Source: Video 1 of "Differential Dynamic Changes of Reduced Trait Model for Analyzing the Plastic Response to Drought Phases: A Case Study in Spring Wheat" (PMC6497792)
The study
The authors withhold water from 16 spring wheat genotypes at tillering, measure 24 traits, and test whether peroxisome abundance, measured with a fluorescent dye, is useful for phenotyping the drought response.

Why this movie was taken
It accompanies the live imaging of dye-stained peroxisomes in wheat leaf epidermis cells. The basal part of a leaf was incubated for 10 min in 1 µM N-BODIPY, a small dye that labels plant peroxisomes (green), and imaged on a laser scanning confocal microscope in resonant mode with four averages. The text cites the movie for normal (non-stressed) conditions; the genotype is not stated. Single panel, one channel, 512 × 512 pixels. 200 frames; the printed clock runs from 0 to 1 min 26.2 s, about 0.43 s per frame (the methods give 0.1 s acquisition per frame). Scale bar 10 µm.

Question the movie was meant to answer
What does N-BODIPY label in living wheat leaf epidermis cells, and how do the labelled structures behave over time?

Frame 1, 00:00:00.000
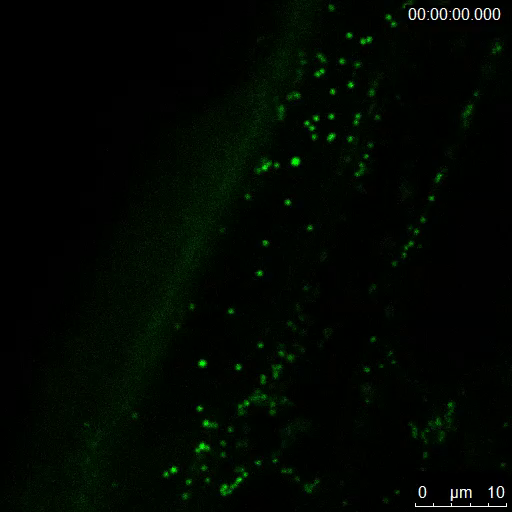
Living wheat epidermal cells are being filmed, each a long cell in which a large vacuole presses the cytoplasm into a thin layer under the wall and into strands crossing the interior. Peroxisomes sit in that cytoplasm, where they detoxify hydrogen peroxide and oxidise fatty acids. In other plants, myosin motors carry them along actin filaments, so they alternate between jitter and fast directed runs. N-BODIPY labels peroxisomes in tobacco and Arabidopsis (PMC5286434), and the movie probes whether the labelled bodies look and move like peroxisomes in an unstressed wheat leaf.

At this moment the dye sits in well over a hundred discrete bodies, typically about 0.5 µm wide at half-maximum and the largest near 0.8 µm, which suits small peroxisomes; without a second marker, other small bodies such as lipid droplets remain possible. The bodies are unevenly spread: scattered singly in what is probably cortical cytoplasm, lined up along a narrow track that is likely a cell margin or strand, and crowded into clusters where cytoplasm may pool. The dark spaces between are probably mostly vacuole. The diffuse band along one side is probably wall or cuticle, through dye or autofluorescence. A single frame cannot show which bodies are travelling.

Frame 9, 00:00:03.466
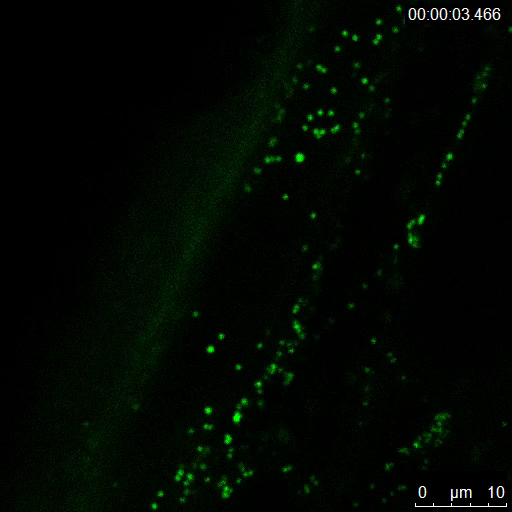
The cell is streaming cytoplasm along discrete routes while nearby regions stay almost still. Small labelled bodies in the middle of the view, first bunched in an arch, string out into a line along the cell's long axis. If its lead body is followed correctly, it runs at about 4–6 µm/s in the last second or so. On the narrow track to its right, bodies seem to travel the opposite way at similar or higher speed, and a curved clump gathers partway along.

Some bodies a few micrometres from the central stream hardly move, and two larger ones creep only about 1–2 µm in total, so tissue shift cannot explain the runs. Bodies in the crowded upper region mostly rearrange locally.

Directed runs beside near-stationary bodies fit myosin XI pulling organelles along actin bundles, with cytoplasmic flow probably sweeping others along. This supports the track as a transport route, and shows that clusters can be passing convoys, not fixed pools. The motion fits peroxisomes, but lipid droplets and other organelles stream too.

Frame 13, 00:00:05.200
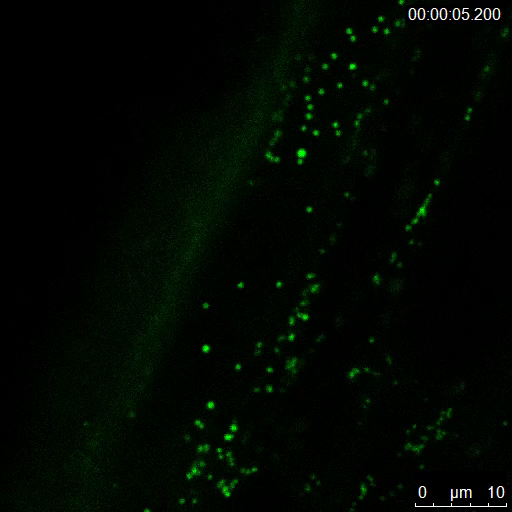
The cell keeps two opposed streams running. On the narrow track, the convoy's rear travels about 14 µm away from the crowded upper region, a steady 7–8 µm/s, and leaves only a few bodies behind it. The curved clump it meets draws out into a thin file, so that pile-up was brief. In the central stream, bodies seem to head the other way at roughly 4 µm/s, opening a gap behind them, while a clump at the stream's base stays put.

To the left of that stream, one body speeds up from about 2 to nearly 5 µm/s and covers some 6 µm, while two neighbours barely move. Bulk flow alone would not easily separate such close neighbours. More likely, each organelle's own myosin attachment to actin decides whether it runs or waits, although a tether or local differences in flow could also hold some back.

This stop-and-go behaviour fits peroxisomes in a living, energised cell, but does not identify them uniquely.

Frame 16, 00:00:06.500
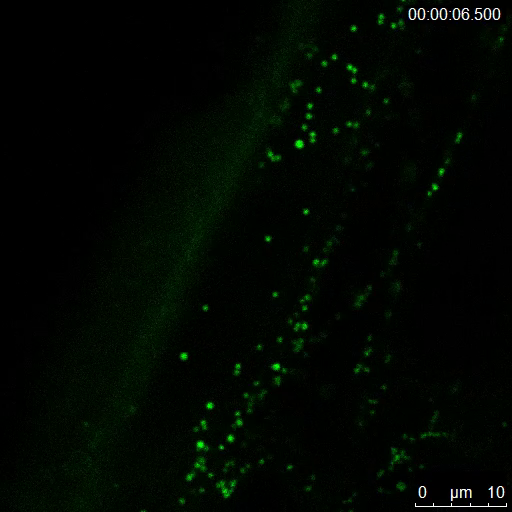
The central stream keeps moving as a body but at half its earlier pace: several bodies and clumps along it advance together at about 2 µm/s, down from roughly 4. Behind them, more labelled bodies fill the gap above the basal cluster, probably recruited from it, though some may rise into focus. Slowing could reflect lower myosin output, crowding or a different set of organelles.

The opposed track still runs at 7–9 µm/s. Its leading clump veers off toward the central stream along a path an earlier body took, then dims, so the route probably branches, perhaps onto a deeper cytoplasmic strand.

Left of the central stream, the runner continues about 6 µm at 4–5 µm/s. Of its neighbours, one stays still, another slips back about 1 µm, and a larger one crosses the cell's axis by 2.5 µm. Such different directions favour separate actin tracks, or tethering, over one shared flow. They fit peroxisomes, without proving identity.

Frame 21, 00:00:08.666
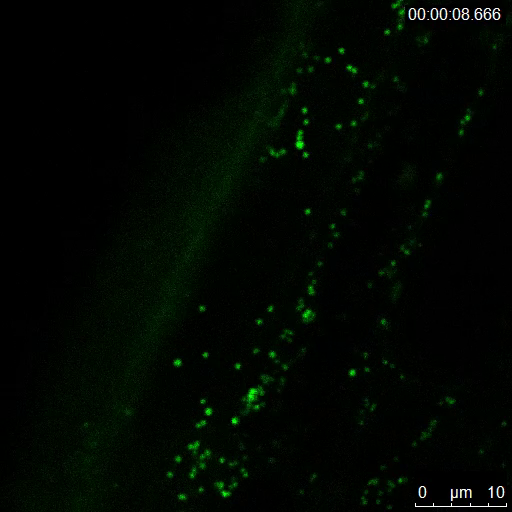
Organelles travel both ways within a few micrometres of each other. Most of the central stream advances at about 3 µm/s, partly recovering its pace, while two labelled bodies just to its left move the opposite way at about 1.5 and 3.5 µm/s. A straight, narrow gap that no organelle has entered so far separates them from the stream. It is probably the wall between two cells, so the pair would be running along the neighbouring cell's margin rather than flowing back within the stream. That neighbour also carries a runner in the stream's direction, about 10 µm to the upper cluster, so it too has two-way traffic. Oppositely oriented actin bundles would explain this, since myosin XI walks only toward the barbed end; a circulating flow within that cell is also possible.

The stream is uneven: one clump creeps at about 0.7 µm/s while bodies behind catch up, and a brighter aggregate assembles nearer the base.

On the opposed track, the convoy slows from about 6 to 2–3 µm/s, bunches, then files off toward the central stream, following the earlier clump's route. That dim clump reaches the stream's edge as a faint streak, so the branch probably joins it. Beside the stream, a touching pair splits: one stays, the other leaves sideways for almost 4 µm.

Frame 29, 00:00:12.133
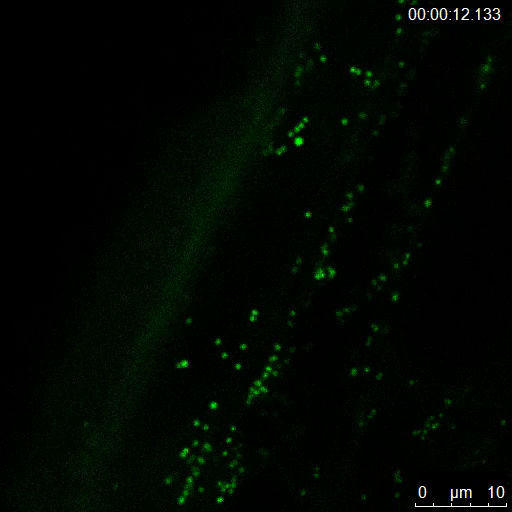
The central stream keeps going, with organelles repeatedly pausing, bunching and dispersing. Its leading clump advances at about 2 µm/s, almost stops near 10–11 s, then moves on. The aggregate nearer the base loosens within about 1.5 s into a file, so it was a traffic jam rather than fused organelles, probably where actin bundles cross or motors briefly detach.

On the opposed track, another convoy bunches at the junction the earlier ones used, then fans out toward the central stream. Faint bodies ahead of it cross obliquely at about 6–7 µm/s to the stream's edge near its base. This repeated use of one path strengthens the case for a stable cytoplasmic strand feeding track organelles back into the stream, dim where it leaves the focal plane.

The lowest cluster is not one pool. A narrow gap that no body crosses sets off a round-ended lobe on its left, probably the tip of another cell. Inside it, two files form along opposite margins: bodies creep toward the tip along one side and away from it along the other, at roughly 0.5 µm/s, as cytoplasm turning round a cell end would.

Left of the stream, across the probable wall, two bodies meet and stay together for about 3 s, perhaps tethered or halted at one site. Lone bodies nearby hardly move, so the tissue remains stable.

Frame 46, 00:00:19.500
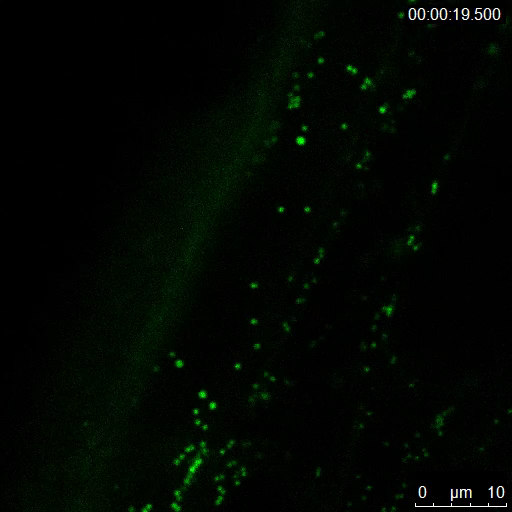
The cell is now carrying part of its central stream a long way. A bright pair of clumps from the mid-stream travels about 20 µm to the upper region, at roughly 2 µm/s at first and then near 3 µm/s. Their spacing widens from under 2 to over 3 µm, so they are probably independent cargoes on a shared bundle rather than one fused mass. Behind them the stream thins and its basal aggregate largely disperses.

In the round-ended lobe of the lowest cluster, bodies pack into a dense file several micrometres long that leads up the inner margin to the tip, while others leave down the outer margin at about 0.5–1 µm/s. The file is therefore probably cytoplasm queuing to turn the cell's end.

To the left of the stream, two bodies run in succession at about 4–6 µm/s along the path the earlier runner took, so that route probably follows a lasting actin bundle. They pass a body that moves less than 1 µm in 7 s, which again suggests tethering; in other plants peroxisomes attach to chloroplasts (PMC4809892), and epidermal ER is another candidate.

The opposed track still bunches at its junction, but upstream it carries fewer than half the bodies it did at the start.

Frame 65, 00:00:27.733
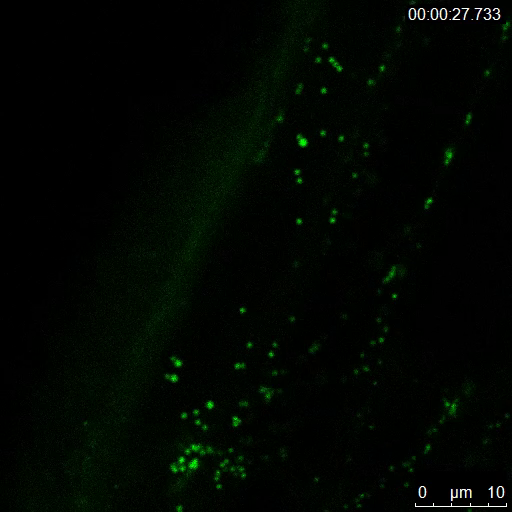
The cell renews traffic on the opposed track, so the earlier thinning upstream was a lull. From about 23 s labelled clumps enter again. If one is followed correctly, it covers roughly 20 µm in the last 2.6 s at about 8 µm/s, reaching the familiar junction with others strung out behind it. The same speed after a gap suggests that the actin route persisted while organelle supply varied. Bodies still cross the oblique strand from the junction toward the central stream at 7–8 µm/s.

The central stream now carries few bodies along its middle, yet a loose clump keeps re-forming at its base, probably a site where bundles meet or organelles are held.

In the round-ended lobe, the file packs tighter at the tip, then by 26–28 s loosens as distinct bodies spread back down its outer margin at under 1 µm/s. Organelles crowd while they round the cell's end and separate as they leave, so they had not fused.

Across the gap above the lobe, one of two neighbours seems to leave at about 3.4 µm/s and almost stop after 4–5 µm, while the other moves less than 0.5 µm in 8 s. A large body in the upper cluster also stays put. Tethering fits this contrast, though inactive motors would too.

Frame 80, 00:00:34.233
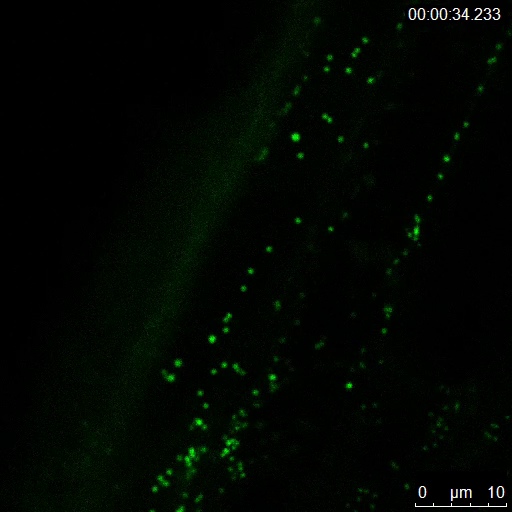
The left-hand cell now launches a batch of organelles. Near 29–31 s faint, out-of-focus bodies just above the round-ended lobe come into focus at the lower end of this cell and join the few already waiting, and a group of about five or six then leaves at roughly 4–6 µm/s along the path earlier single runners took. No body crosses the gap from the lobe, so the batch probably rises from deeper cytoplasm of the left-hand cell itself. Departure as a batch suggests a hold-up at the exit, and stringing out during the run suggests independent cargoes; locally accelerating cytoplasm could also launch a group, and in tobacco a motor-free tracer moves as fast as peroxisomes do (PMC4591342).

A body that had held still at this lower end leaves its site by about 31 s, so such pauses are reversible, fitting transient tethering or idle motors. Two bodies near the outer wall and one in the upper region barely move as others pass.

In the next cell, the clump at the central stream's base slips back almost 4 µm and merges with the file below it before dispersing, so that base can feed organelles both ways. The opposed track carries another convoy at about 8 µm/s.

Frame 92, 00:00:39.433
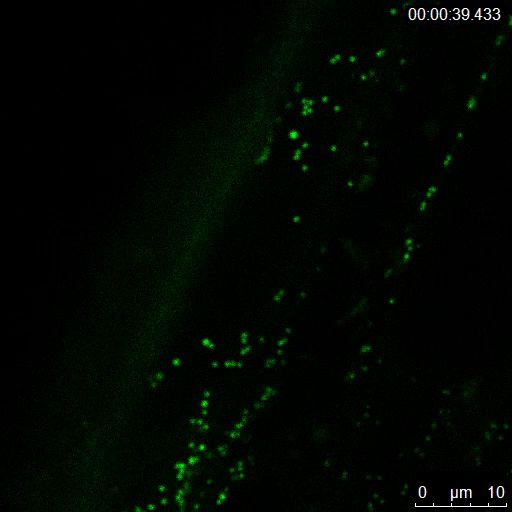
The left-hand cell delivers part of the released batch to its upper region. By about 35 s the labelled bodies, strung out when last seen, have regrouped into two or three tight clumps, so convoys can re-form in transit. If the leading clump is followed correctly, it runs at about 6 µm/s, slows to 1–3 µm/s beside the large stationary body, then passes it at nearly 5 µm/s. A cluster of about five bodies now sits beyond. The slowdown could reflect an actin crossing, crowding or a change of bundle; the large body moves less than 0.5 µm throughout, which again fits tethering.

Lower in the same cell, a short row of bodies barely advances for several seconds. Across the organelle-free gap, loosely scattered organelles draw into a file that refills the base of the central stream. After 39 s still no body has been seen on that gap, so the stalled row and the moving file are probably in different cells, each running its own traffic.

The opposed track still carries clumps at roughly 6–9 µm/s; its junction clears, then bunches again near 38.6 s, as expected of a fixed bottleneck.

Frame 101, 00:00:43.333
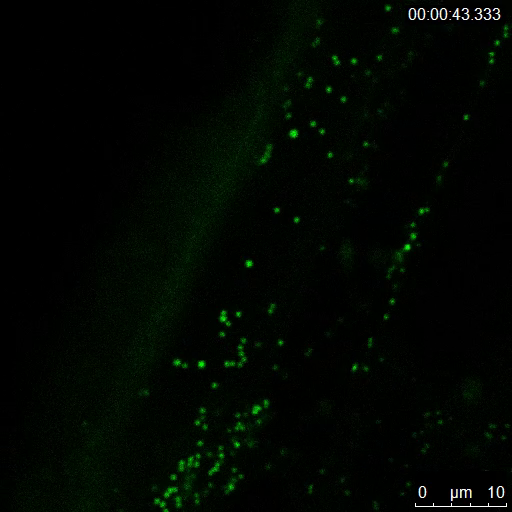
The left-hand cell sends more organelles along its route while holding others within a micrometre or two of it. A bright labelled body, if followed correctly, leaves this cell's lower end at about 4 µm/s, slows to 2 µm/s beside the short stalled row, then speeds up near 41.6 s to roughly 6 µm/s. Another runner moves at 5–6 µm/s ahead of it. A later body arrives at nearly 4 µm/s and almost stops close to the same place, so this is probably a local site of crossing bundles or docking.

The row itself shifts less than 0.5 µm, and more bodies line up behind it in an L, perhaps held by ER or an unlabelled organelle. A bright body nearby waits about 3 s and then seems to depart, so holding can be reversible. Since runners and row share one cell here, the contrast argues for local holding.

In the upper region, the delivered five-body group disperses around the still-fixed large body, arguing against fusion. A new convoy on the opposed track slows from 6–8 to about 4 µm/s as it reaches the junction, supporting a fixed bottleneck.

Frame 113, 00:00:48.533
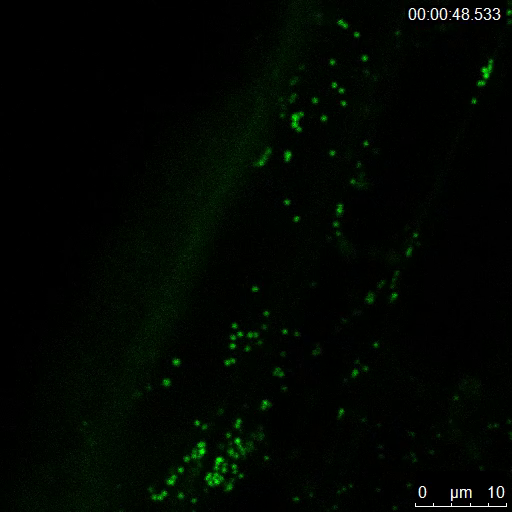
The left-hand cell moves a batch of organelles from beside the stalled L to its upper region, where they jam. A tight group of labelled bodies runs at about 4–5 µm/s and strings out. The runner ahead slows from 5–6 µm/s to under 1 µm/s near the large stationary body, then edges on. That site has now slowed traffic twice, so it is probably an actin crossing or docking point. By 48.5 s several bodies form a tight cluster there, and the large one is no longer distinct: it may have been dislodged, left focus, or been a stack of organelles.

The L loosens and spreads while its end pair stays put, suggesting a local anchor rather than uniformly idle motors. A bright body that had waited nearby moves over 4 µm toward the outer wall and back past a fixed neighbour, so held organelles can also leave against the main direction.

The opposed track carries a clump roughly 22 µm at a steady 8–9 µm/s, and another enters behind it. Bodies also pack more tightly both in the round-ended lobe and, across the gap, in the central stream's base, so supply is building in two probably separate cells.

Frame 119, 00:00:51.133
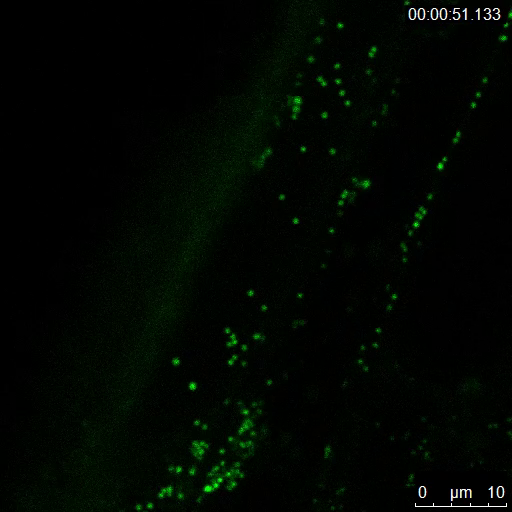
The cell spreads a convoy on the opposed track into a file. Its leading clump covers about 17 µm, slowing from roughly 8 to 5–6 µm/s before recovering to about 7, and draws out into a chain of separate labelled bodies. A following group enters at about 8 µm/s, closes the gap, then slows along the same stretch. Slowing twice there suggests a local hindrance, such as a bundle bend or crossing, though chance pauses are possible.

Beyond, faint defocused bodies between track and central stream seem to move toward the stream, where a brighter group appears; this favours a deeper branch joining it. More bodies climb the stream at about 5 µm/s.

The upper jam loosens within a second, exposing a bright body that then hardly moves. It may be the earlier stationary one, hidden rather than dislodged. A slow straggler catches up with it at about 2.4 µm/s. Near the outer wall, the reversing body goes another 2.8 µm and stops, while its neighbour never shifts, again fitting individual control by motors and tethers.

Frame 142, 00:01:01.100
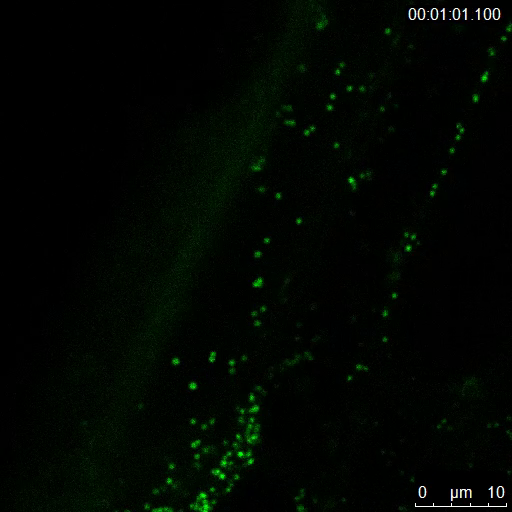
The left-hand cell holds a queue on its route for several seconds, then releases much of it at once. A compact trio in the stalled L moves less than 0.5 µm from about 53 to 57.6 s, while a labelled body ahead is joined by another and also waits. By 59.4 s both groups have advanced 3–4 µm, and a string of bodies now occupies the route ahead; average speed is only about 2 µm/s, below earlier runs. Near-simultaneous departure suggests a shared hold-up cleared, perhaps an actin crossing, or that local flow resumed. One body at the L's base stays within about 0.2 µm for all 10 s, so it is probably tethered separately, as may be the two unmoving bodies near the outer wall.

In the next cell, the oblique strand from the track's junction to the stream slows from about 8 to 4 µm/s after 55 s. From about 57 s a faint, defocused file leaves the junction, bends into an arch and sweeps toward the stream's base, where bodies crowd. It travels from track to stream, so the two opposed routes are linked in one circulation, probably within a single cell. The slowdown could mean fewer active motors, or a strand that is shortening or sinking out of focus. Within the lobe, the compact clump disperses.

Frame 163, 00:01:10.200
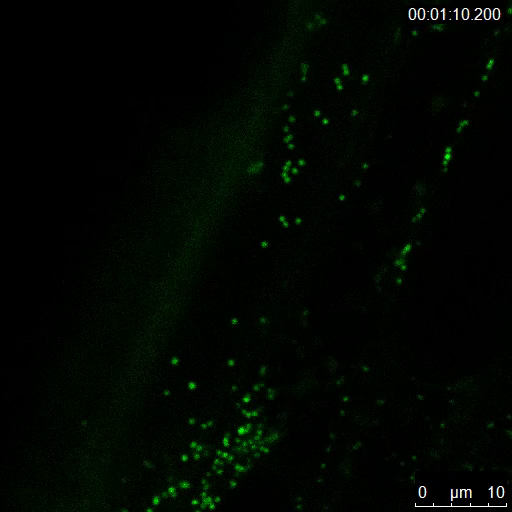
The oblique strand that returned track organelles to the central stream falls almost empty. The faint arching file draws into the stream's base by about 62–63 s, and after that hardly any body crosses, although about two per frame did so earlier. Organelles keep entering the track, so they pile up: the track slows toward the junction, which stays crowded, and more bodies appear on a lower strand continuing beyond it. The strand has probably retracted, moved out of focus or lost its actin, and part of the traffic is diverted. The stream's base packs tightly near 66–67 s, then spreads, while a bright body at its top slips back about 2 µm.

The left-hand cell completes its release. A pair leaves the stalled L at about 4–5 µm/s, meets the slower group ahead and, by about 64 s, packs with it into a curved clump of roughly eight labelled bodies. The clump draws out into a file within 2 s, its front advancing at about 4 µm/s, then a new bunch forms farther up and creeps at 1–2 µm/s. Repeated bunching fits independent cargoes meeting slow points on shared bundles. The convoy passes a body that moves less than 0.2 µm in 9 s; the L's base body, two near the outer wall and a trio at this cell's lower end also hold, so tethering is probably widespread.

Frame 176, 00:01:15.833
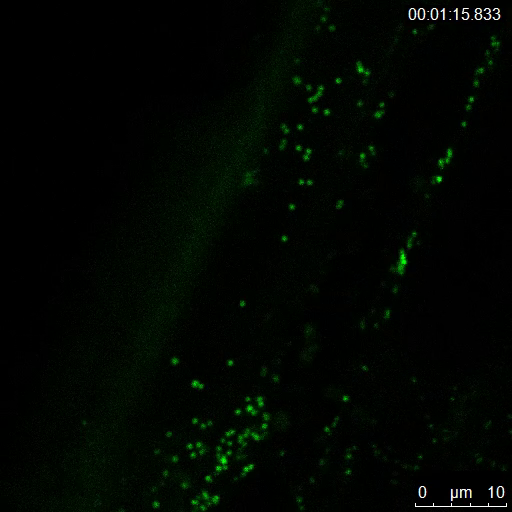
The cell is refilling the upper part of its central stream. From about 72 s, bright labelled clumps climb in succession at roughly 5–7 µm/s, if followed correctly, and the first covers about 20 µm with little slowing. Faint, defocused bodies lie behind them, so some organelles may be rising from deeper cytoplasm. The packed base is the likelier source than the oblique strand, which carries only about half its early traffic and was almost empty just before.

The opposed track still carries clumps at about 5–7 µm/s into its junction, which packs, draws into a file and packs again. The lower strand beyond it now holds several times the bodies it held at mid-movie, so the track's outflow has probably shifted toward it.

Only a few micrometres from the stream, but across the probable wall, the left-hand convoy loosens and moves on unevenly. One group advances about 3 µm in just over a second, then nearly stops beside a pair that has stayed within about 1 µm throughout; a clump ahead also creeps. A docking site or bundle crossing in that cell could hold them, while the stream next door runs freely. The long-held bodies near that cell's lower end and the outer wall remain fixed, further supporting tethering.

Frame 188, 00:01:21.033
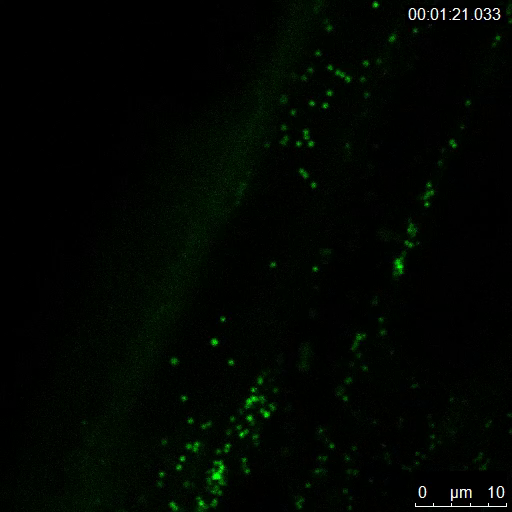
The left-hand cell lets organelles that travel together part company. Near the outer wall, a labelled pair waits until about 77 s, then creeps roughly 4 µm at 1–2 µm/s, pauses, and splits by 81 s: one body stays while the other runs ahead at about 3 µm/s. The pair was therefore two organelles sharing a path, not one fused body. Nearby, a single body slips back about 1.4 µm, waits near 2 s, then runs some 7 µm forward at 2–3.5 µm/s; rebinding to an oppositely oriented actin bundle, or release from a tether, could explain this.

In the next cell, bodies leave the opposed track's crowded junction in a loose, curved file at up to about 3 µm/s along the lower strand, which now holds five or six bodies per frame while few take the oblique strand to the stream. The diversion has therefore lasted over ten seconds. Two bodies beside the lower strand stay within 0.2 µm throughout, further supporting local tethering.

The upper central stream empties as its clumps move on, so its refilling was a passing wave, while bodies at its base pack into files and a dense clump. The left-hand convoy stays stalled.

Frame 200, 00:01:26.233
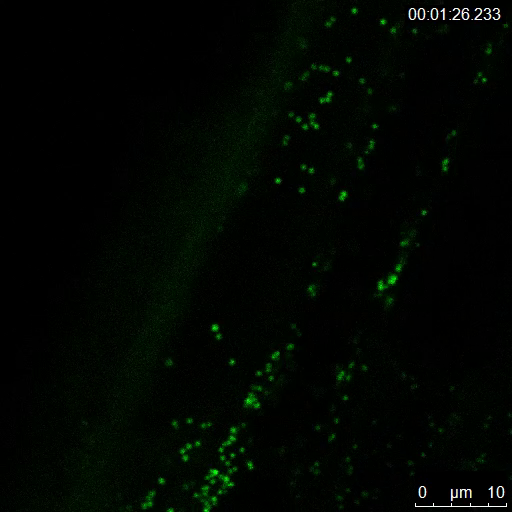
The cell sends another wave up its central stream, so supply there is episodic. Labelled bodies creep off the base at about 2 µm/s, then the file climbs at roughly 4–6 µm/s if followed correctly, with some faint, deeper bodies apparently rising into focus. The base clump persists as a new file draws out above it, and the dense clump lower in the base loosens into separate bodies, again a queue rather than fusion. The opposed track's junction holds a clump for about 4 s, then its front advances some 2 µm; the oblique strand to the stream is again nearly empty and the lower strand carries about seven bodies per frame.

Near the outer wall of the left-hand cell, one body runs about 7.5 µm at 3 µm/s and stops beside another that moved 1.4 µm and halted. Both then stay nearly still, so a local docking site is likely. One body beside the lower strand has apparently held within about 1 µm for the whole 86 s.

Over the movie, N-BODIPY marks separate organelles that alternate between runs and long holds, as peroxisomes do on actin in other plants, and that keep to compartments separated by gaps almost no body enters. Their identity, and the roles of myosin, flow and tethers, remain untested here.

